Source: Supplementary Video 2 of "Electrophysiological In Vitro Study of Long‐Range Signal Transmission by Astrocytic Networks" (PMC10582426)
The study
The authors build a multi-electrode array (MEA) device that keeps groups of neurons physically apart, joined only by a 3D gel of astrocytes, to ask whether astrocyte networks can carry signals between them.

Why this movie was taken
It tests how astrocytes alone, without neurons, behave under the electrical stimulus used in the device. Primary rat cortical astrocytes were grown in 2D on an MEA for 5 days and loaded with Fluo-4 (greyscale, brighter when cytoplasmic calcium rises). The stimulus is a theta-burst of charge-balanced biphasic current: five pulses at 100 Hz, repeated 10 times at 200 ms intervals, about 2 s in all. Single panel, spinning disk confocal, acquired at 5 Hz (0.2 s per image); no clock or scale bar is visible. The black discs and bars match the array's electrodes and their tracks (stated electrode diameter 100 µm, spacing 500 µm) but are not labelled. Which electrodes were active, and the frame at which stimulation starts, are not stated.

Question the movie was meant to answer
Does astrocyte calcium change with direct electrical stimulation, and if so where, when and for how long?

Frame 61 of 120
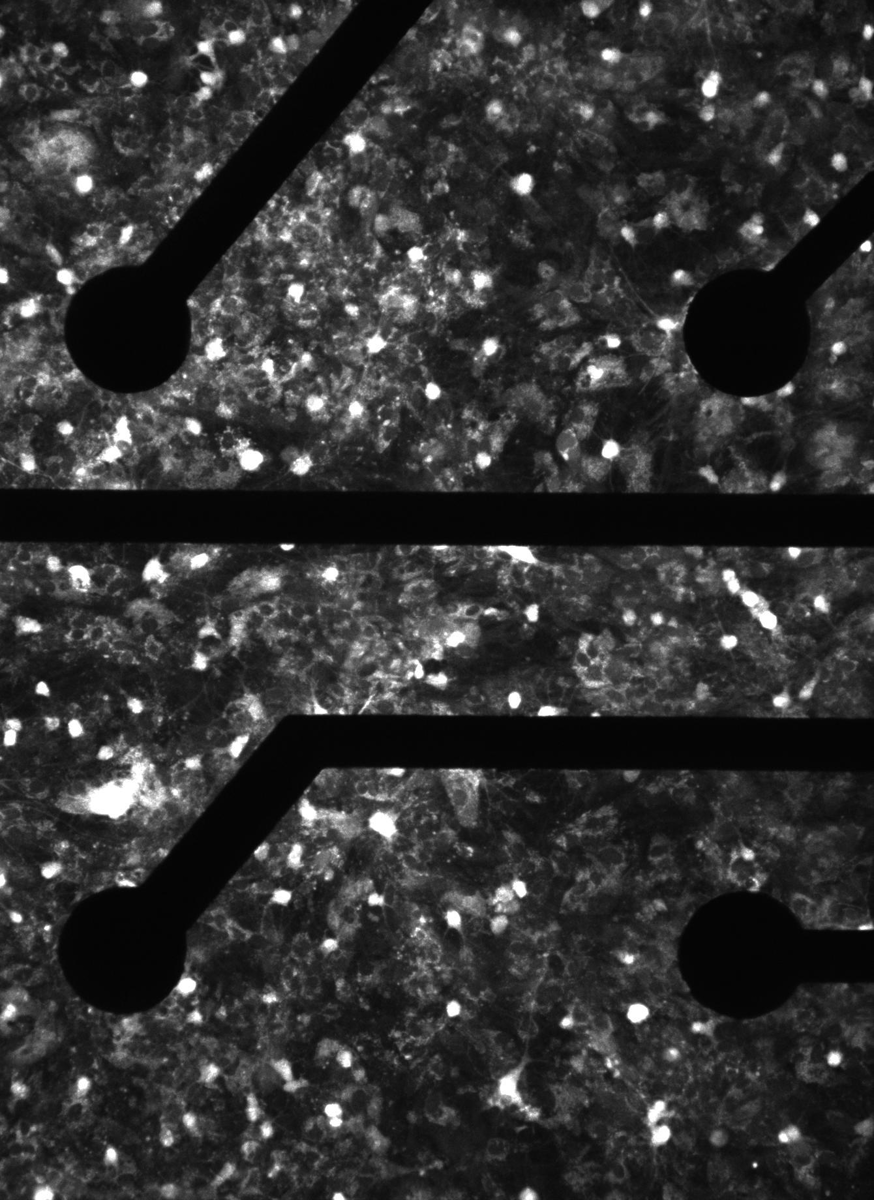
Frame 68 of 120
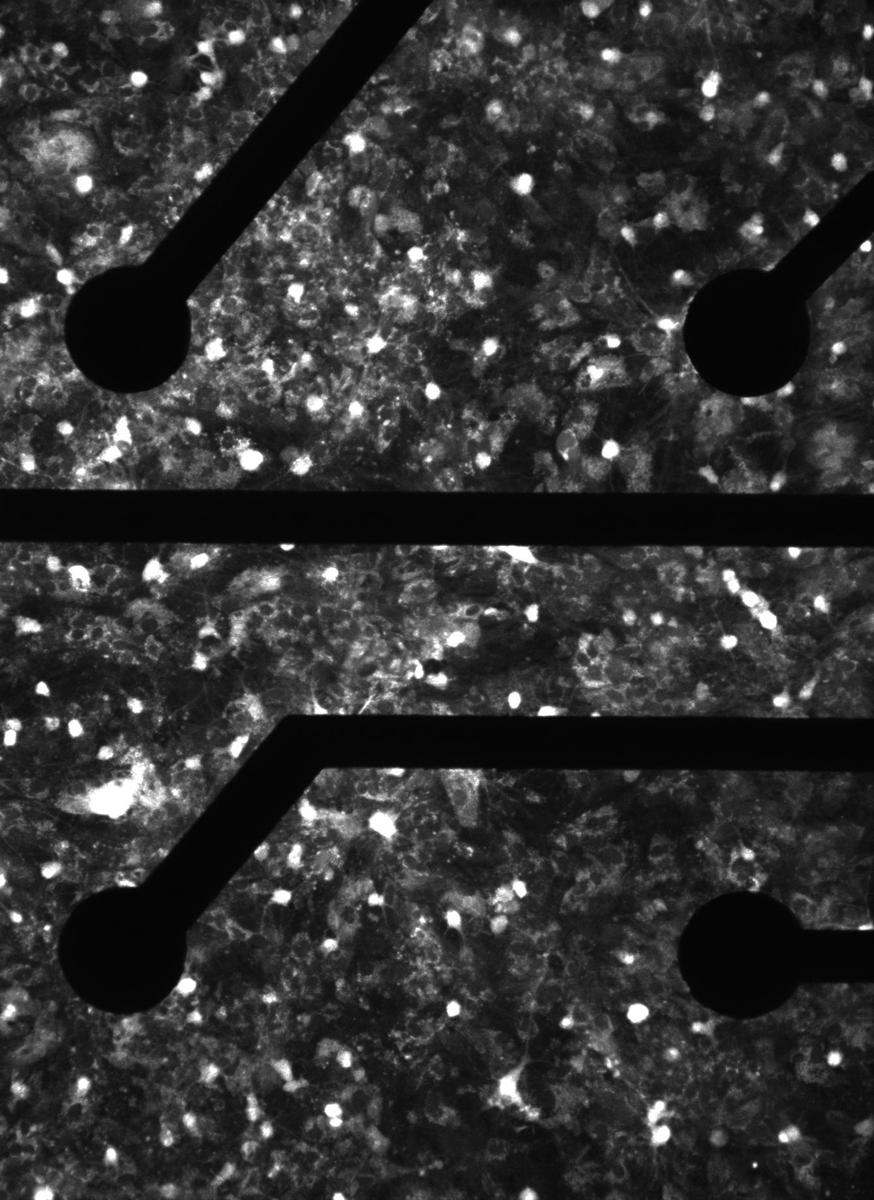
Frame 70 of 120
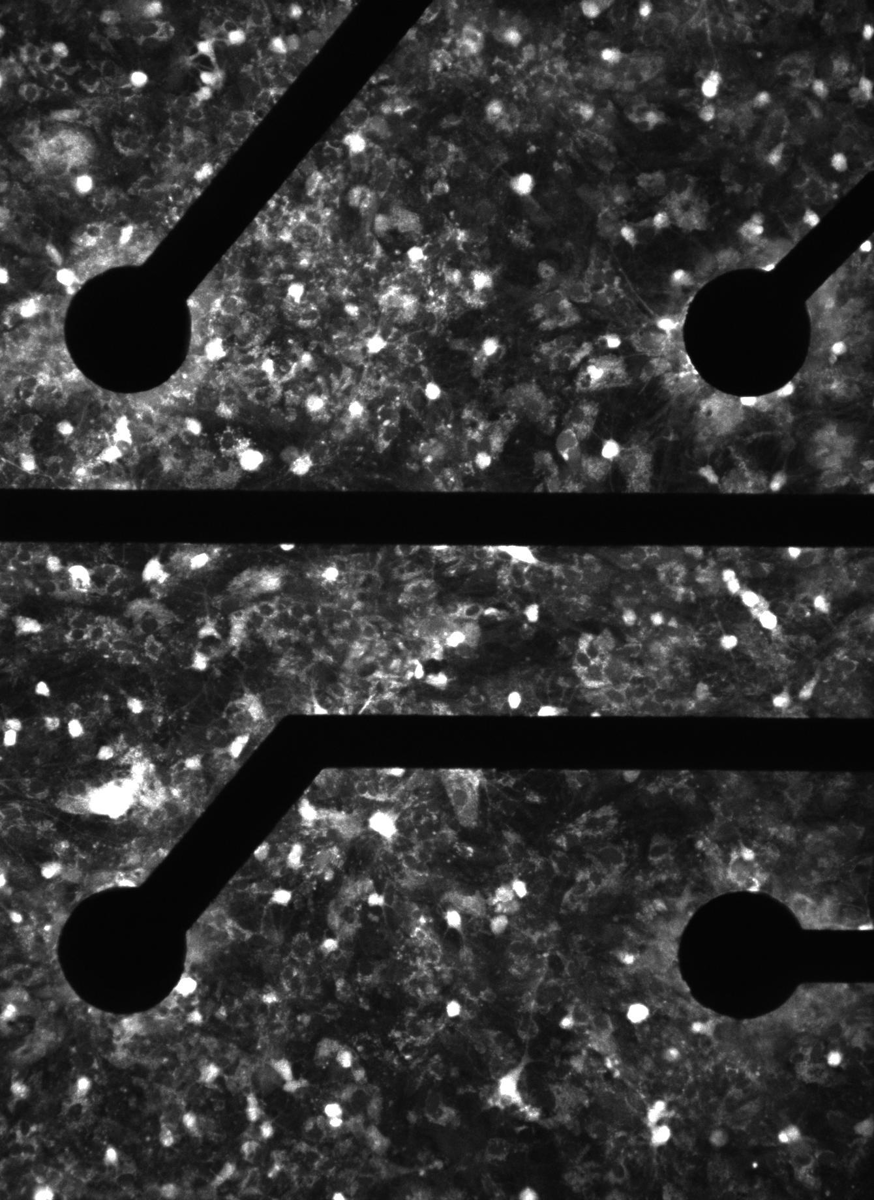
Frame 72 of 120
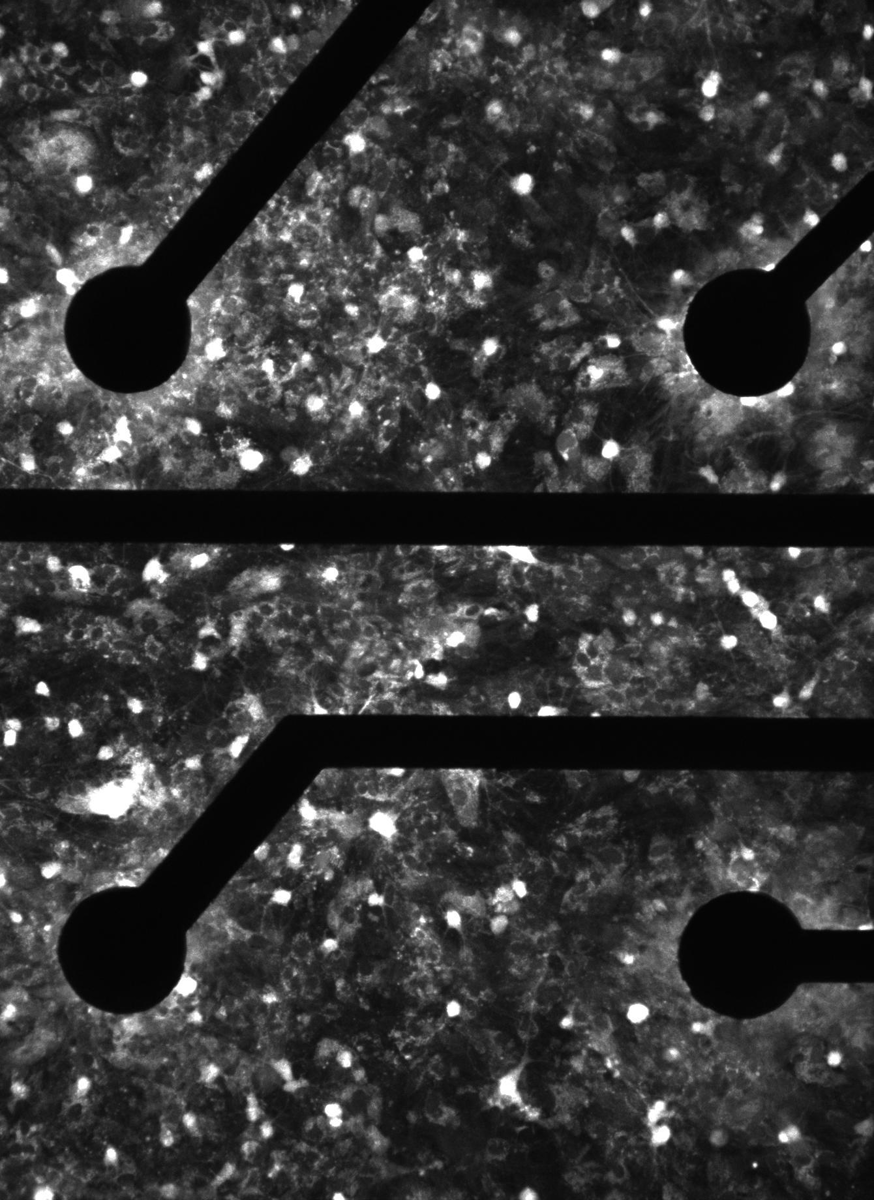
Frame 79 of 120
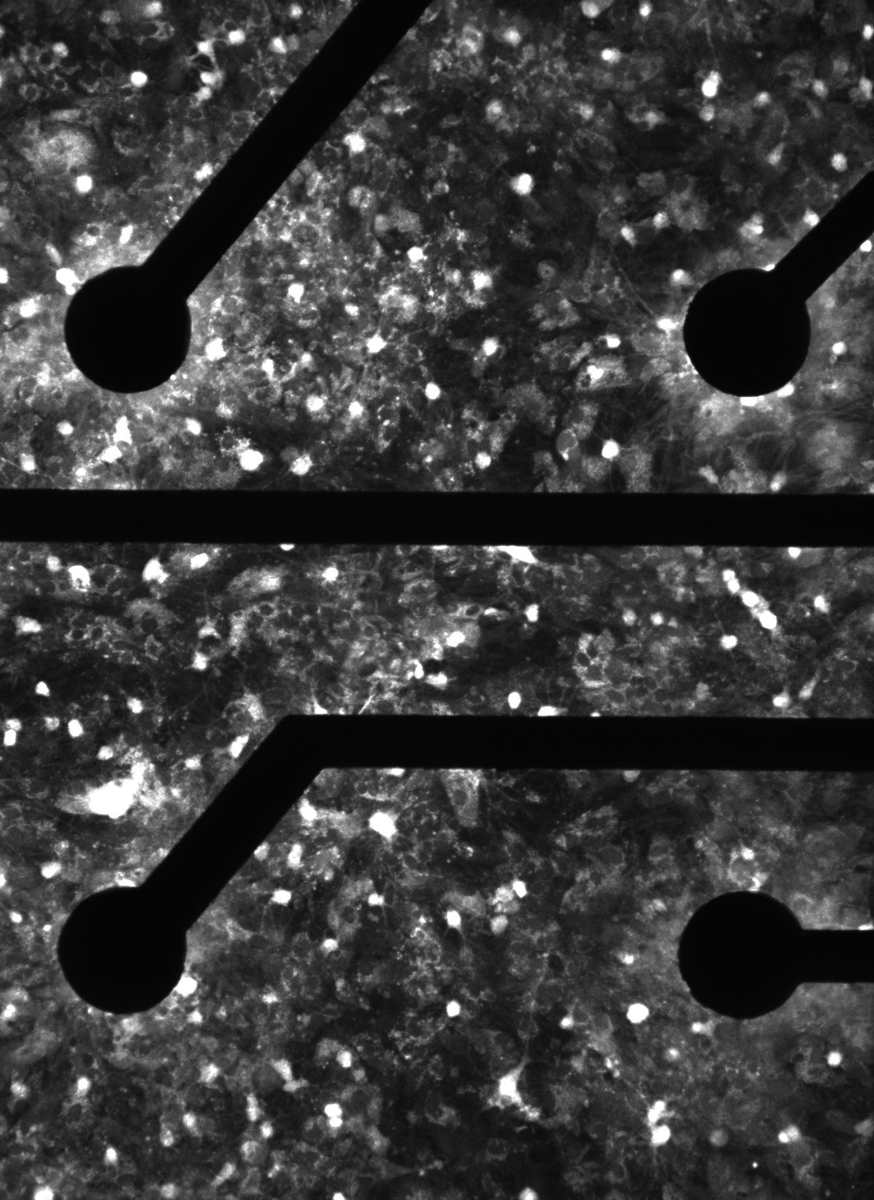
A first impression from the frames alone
The calcium front starts faster than ordinary astrocyte waves and slows as it travels. Notes 6-8 measured the outer edge of raised Fluo-4 at about 45-70 µm beyond the rims at 13.8 s, 70-90 µm at 14.2 s and 165-190 µm at 15.6 s. That is nearly 100 µm/s at first and about 50 µm/s later, against the 9-23 µm/s cited in the notes for mechanically triggered waves. The amplitude falls steeply with distance, so most cells do not regenerate the full signal. Slowing and fading fit a messenger spreading from a disc-shaped source, but the distances covered seem too large for simple diffusion of ATP or IP3 at ordinary rates. A third possibility is that the pulse train is itself the wave-maker: each five-pulse group pushes cells in weaker field past threshold, so recruitment looks like travel. This would be a stimulus-paced pseudo-wave with little signalling between cells, and it matters for a study asking whether astrocytes carry signals. A 5% threshold also makes any smooth, growing halo look like a moving front.

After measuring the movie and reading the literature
Astrocyte calcium wave slows unevenly; high speed unproven
After the shock, a wave of raised calcium spreads out from all four electrodes in this one movie and slows in about two thirds of directions, but its unusually fast start depends on a frame interval that the paper's own graph contradicts.

What cannot be tested comes first: there is one stimulated movie, no blocker, no single burst and no time stamps. Neither mechanism nor absolute speed can be settled here.

What is seen is a real outward sequence. Astrocytes at all four discs brighten at frame 69, and raised calcium then appears farther out. Distant patches stay at baseline before they rise, and the moment of steepest rise moves outward. The image does not drift and the opaque discs barely brighten, so movement and scattered light fail as explanations. The first reader's edge positions are closely reproduced: 40-60, 70-90 and 150-160 µm at frames 70, 72 and 79.

Slowing is common but not general. It holds in 22 of 32 directions. Between the electrodes it holds in 9 of 11, by 1.67-fold (1.13-2.05), but the steepest-rise measure gives 7 of 11 and an interval that includes no slowing. Outward, 13 of 21 slow, and the median cannot be told from none. Away from the lower-left disc the front holds 22.9 then 22.5 µm per frame. No single law of travel fits all directions, and quoted speed falls from 88 to 57 µm/s as the threshold rises.

The striking claim, a start faster than ordinary astrocyte waves, rests on the clock. Methods say 0.2 s per image. Yet all four cells plotted in Fig. 4B match the movie near 0.5 s per frame: 0.50 by curve fitting, 0.45-0.47 with fixed regions. The same fit returns 0.20 for Video 1, so it can find the stated interval. At 0.5 s the front runs at 28-49 µm/s near the discs, overlapping the paper's 40-70 and closer to the published 22.6. I infer that this clock is likelier; it is not proven.

Stimulus pacing alone is unlikely: 28% to 59% of responding patches within 200 µm join after the train, depending on the clock. A milder version survives. Beside the two lower discs the front slows about four frames after onset, which on the slower clock is when stimulation ends. Other sectors break at other times or hardly at all. Cells in weak field might also simply answer late, without signalling.

A fading astrocyte wave that slows about two-fold within some 200 µm is known from Fujii and colleagues, who separate a gap-junction zone from an ATP zone. The source reports the wave, its speed and the delays. What remains new is small: uneven slowing from a disc-shaped electrical source. The useful by-product is the mismatch between Methods and Fig. 4B, which changes speeds about 2.5-fold.

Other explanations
1. Stimulus pacing as the whole cause: 0.1. As driver of an early phase, followed by slower coasting: 0.3, not excluded. For: break in speed at +3.8 frames (BR interior) and +4.3 (BL interior), which is stimulus end if frames are 0.5 s. Against: break is at +2.8 (BR exterior) and +6.2 (TL exterior), and little or no slowing break elsewhere; much recruitment follows the train. Burst-locked steps cannot be resolved at either clock. 
2. Field-graded latency without signalling between cells: 0.2 as main cause. For: amplitude and latency both grade smoothly with distance. Against: flat baseline, then delayed rise, with onsets after the train. Post-train onset does not exclude slow integration. 
3. Passive diffusion from the disc: 0.25 as a contributor. For: arrival time goes as d^1.7-1.9 in BR and BL interior. Against: d^0.98-1.15 in BL exterior, TR and TL interior. Effective coefficients 2,700-4,900 µm²/s at 0.2 s become about 1,100-2,000 at 0.5 s, so 'too large for diffusion' is weakened, not refuted. 
4. Scatter, focus or threshold artefact as the whole effect: under 0.03. 
5. Off-field electrodes: may affect outer margins; could help explain outward wedges that do not slow. Untested. 
6. The 0.2 s clock is right and the front really runs at about 70-124 µm/s: 0.25. 
Rivals 1-3 can act together, so these do not sum to one.

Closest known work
Nearest: PMC5640625 (opened, passages), cultured astrocytes: proximal persistent rise at 22.6 µm/s by gap junctions, distal transient at 9.3 µm/s by ATP, distal radius 201 µm; cites earlier reports of declining amplitude and velocity. Same: fading, about two-fold slowing, similar range. Differs: mechanical point stimulus, pharmacology, slower. Left as new: only an electrical disc source, direction-dependent slowing, and a possibly higher speed. PMC10582426 (source, opened): 40-70 µm/s. PMC11405283 (opened, passages): electrical stimulation of astrocytes on graphene electrodes; no front speed in passages found. Not opened, search text only: PMC13738708 (endothelial injury wave that slows and stops at 197 µm), PMC2928752 and PMC3997029 (astrocyte gap-junction wave models).

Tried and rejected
Drift, splice, saturation and scatter: clean. Thresholds 3-30% against normalised onset and steepest rise: sequence survives, quoted speed changes. Linear, square-root and power laws: none fits all directions. Wedge test: maximum-slope slowing between electrodes not significant (1.34x, 0.65-1.77); 10 of 32 wedges do not slow by normalised onset; two-speed fits improve the cost by only 2.6% over the pooled interior, 20% in BR interior, 0.1% in BL exterior. Clock: fitted 0.50, fixed regions 0.45-0.47 s/frame; figure curves and cell positions were read by eye. Intervals in a check come from 120-patch resamples and ignore spatial correlation; a check resamples wedges instead. Patches are 13 µm squares, not cells. Unreached areas darken about 1% after frame 73, delaying low-threshold onsets far out.

